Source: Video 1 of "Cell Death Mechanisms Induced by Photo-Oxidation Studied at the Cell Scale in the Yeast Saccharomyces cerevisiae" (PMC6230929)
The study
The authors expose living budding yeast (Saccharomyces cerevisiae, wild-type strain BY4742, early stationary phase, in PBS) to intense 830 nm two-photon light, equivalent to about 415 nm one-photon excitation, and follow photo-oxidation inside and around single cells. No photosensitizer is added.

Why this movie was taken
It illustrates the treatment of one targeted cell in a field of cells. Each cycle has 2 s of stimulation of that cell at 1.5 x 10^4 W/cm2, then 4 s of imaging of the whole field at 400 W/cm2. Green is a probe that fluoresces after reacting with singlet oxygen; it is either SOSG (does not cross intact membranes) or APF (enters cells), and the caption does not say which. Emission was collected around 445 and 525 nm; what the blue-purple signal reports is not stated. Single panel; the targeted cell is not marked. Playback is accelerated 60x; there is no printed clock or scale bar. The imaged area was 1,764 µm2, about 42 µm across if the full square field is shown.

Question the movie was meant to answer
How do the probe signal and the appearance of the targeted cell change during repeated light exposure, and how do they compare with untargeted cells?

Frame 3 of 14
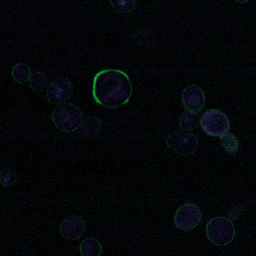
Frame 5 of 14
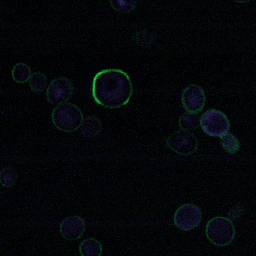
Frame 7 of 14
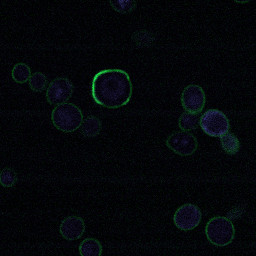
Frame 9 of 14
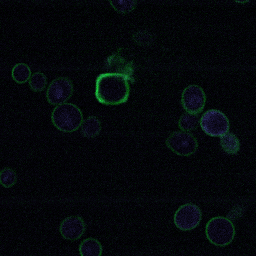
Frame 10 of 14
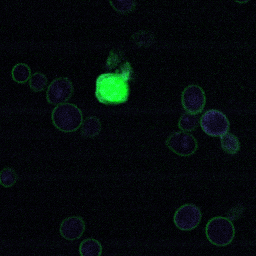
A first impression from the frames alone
The targeted cell becomes squarer in light and its wall keeps a rounded-square form after pressure is lost. Seen: lit stretches move outward while the cell is closed, and the shrunken remnant is a rounded square for the rest of the movie, with sides along the same axes as the abrupt rim steps. Established: turgor stretches elastic yeast walls, so purely elastic recoil should return towards the relaxed, rounder form. Inference: light may have caused lasting wall remodelling, such as plastic yielding of lit stretches or photo-oxidative crosslinking that fixed the deformed shape. Light-moulded wall shape would be unusual. Probe oxidised only in a square region could mimic part of this, although the hollow rim in frame 9 suggests real wall shape.

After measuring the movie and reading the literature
One partly lit yeast cell shrinks square
In the one targeted cell of this movie (1 of 1), the outline bulges mainly where an inferred box of intense light falls, then the cell bursts, shrinks by about 18% in radius and stays a rounded square; whether light permanently changed the wall is untested, because there is no wall stain and no second cell lit in this way.

The tests that would decide this finding are missing: a wall stain, a second partly lit cell, a differently shaped box, and a quencher or oxygen control. What follows is one cell (1 of 1).

A yeast wall is an elastic bag under pressure. When the membrane fails, the bag should shrink towards its unstressed form. Did light change that form?

The frame-2 label steps reveal where light fell. They lie on three straight image-axis lines, so a box left the right and bottom poles dark and grazed the top. Over six frames lit stretches moved outward by 0.78 px on average, and unlit stretches did not move. Inner and outer rim edges moved together, so this is not merely thicker staining. None of six untargeted cells became squarer, although their angle-by-angle noise approaches the target's movement.

Between frames 8 and 9 the cell burst at the upper right and its outline lost a third of its area. The rim vanished from its old position, unlit parts included. The hollow remnant is squarer than uniform shrinkage predicts: harmonic 0.042, against 0.017 for the shrunken pre-burst outline and 0.001 for a circle. The shape then held to frame 14.

Several measurements go against light moulding. The upper-left corner was present in frame 1. Without the burst sector, squareness hardly rose before lysis, so most appeared during collapse. Lit and unlit stretches shrank on average by the same ratio, 0.814 and 0.816. In favour, two of three lit corners that can be judged kept 0.87 of their frame-2 radius, against 0.82 for the unlit right and bottom; the third kept 0.81 (ratios). Uneven elastic collapse could give the same pattern and was not modelled.

A square of oxidised probe is weaker: right and bottom edges match the box, but top and left edges sit inside it, and expelled material glows outside it.

The authors report sudden shrinkage and attribute leakage to release of a stretched wall; I found no mention of shape. None of three whole-cell targets in Figs 1, 2 and S2 ends square, but their boxes enclose nearly all of the cell. They are consistent with a box-edge effect without testing it. Elastic and plastic yeast walls are known; searches found no light-patterned one.

Conclusion: the shape change is real in this cell. Retained stretching of lit wall (about 40%) barely leads uneven elastic collapse (about 38%). Cause and chemistry are untested.

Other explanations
1. Uneven elastic collapse: native uneven resting shape or stiffness (NW corner) plus flattening or buckling of the poles; about 38%. For: NW corner pre-exists; most extra squareness appears at lysis; lit W side is also flat; lit and dim mean ratios are equal. Against: NE, SW and SE stretches moved out while lit. The null in a check excludes only uniform shrinkage, not this rival.

2. Probe oxidised only in the box mimics a square; about 10%. For: remnant right edge x=126.6-128.6 and bottom y=101.5-104.5 lie on the inferred box edges. Against: top y=72.5 and left x=95.4 lie inside the lit area; frame 9 is hollow; the previously visible dim rim left its old position; expelled material is bright outside the box here and in Fig S2C.

3. Focus shift, tilt, or leaking membrane/periplasm rather than wall dominating the rim; about 12%. For: rim width 3.0 to 3.95 px at lysis; no wall stain. Against: neighbours keep position and shape; remnant stable over five frames.

Neighbour-wide drift or distortion is not supported by the six controls; frame 9 is not saturated.

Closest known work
Nearest, PMC6230929 (opened, source): same burst and elastic shrinkage. Left as new: lit arcs moving out before the burst and a squarer remnant, in 1 cell. 
PMC6763471 (opened, passages): budding yeast wall modelled as elastic plus irreversible plastic expansion above a critical turgor; gives the mechanism class, not light-patterned. 
PMC4618311 (opened, passages): fission yeast wall elastic strain up to 30% on plasmolysis; same recoil, no light or fixed shape. 
PMC10274794 (opened, passages): turgor borne by the wall; no patterned damage. 
PMC13564130 (opened, passages): laser damage of wall and membrane in budding yeast, read out by repair factors; passages read do not describe cell outline. 
PMC5043577 (search listing only): spatial wall elasticity in mating yeast. 
PMC4170706, PMC4765547 (search listing only): hydroxyl radicals cut wall polysaccharides, a possible softening chemistry. 
PMC8326406 (search listing only): porphyrin photosensitizer accumulates in the Candida envelope. 
Ten searches of titles and abstracts returned no yeast wall moulded to an illumination outline.

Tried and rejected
First neighbour controls used wrong centres and were noise; redone in a check. The a check frame-1 outline was too dim and was replaced by a smoothed version. Early remnant contours were captured by the plume at top right; later fits leave that sector out. Truncation by the box was tested by edge position and old-rim signal and fails on the top and left. Source figure files were not available to run_python, so figure shapes are judged by eye. Blue as an independent cytoplasm edge was not used because blue rises with green on the rim. A non-uniform elastic shell was not modelled.

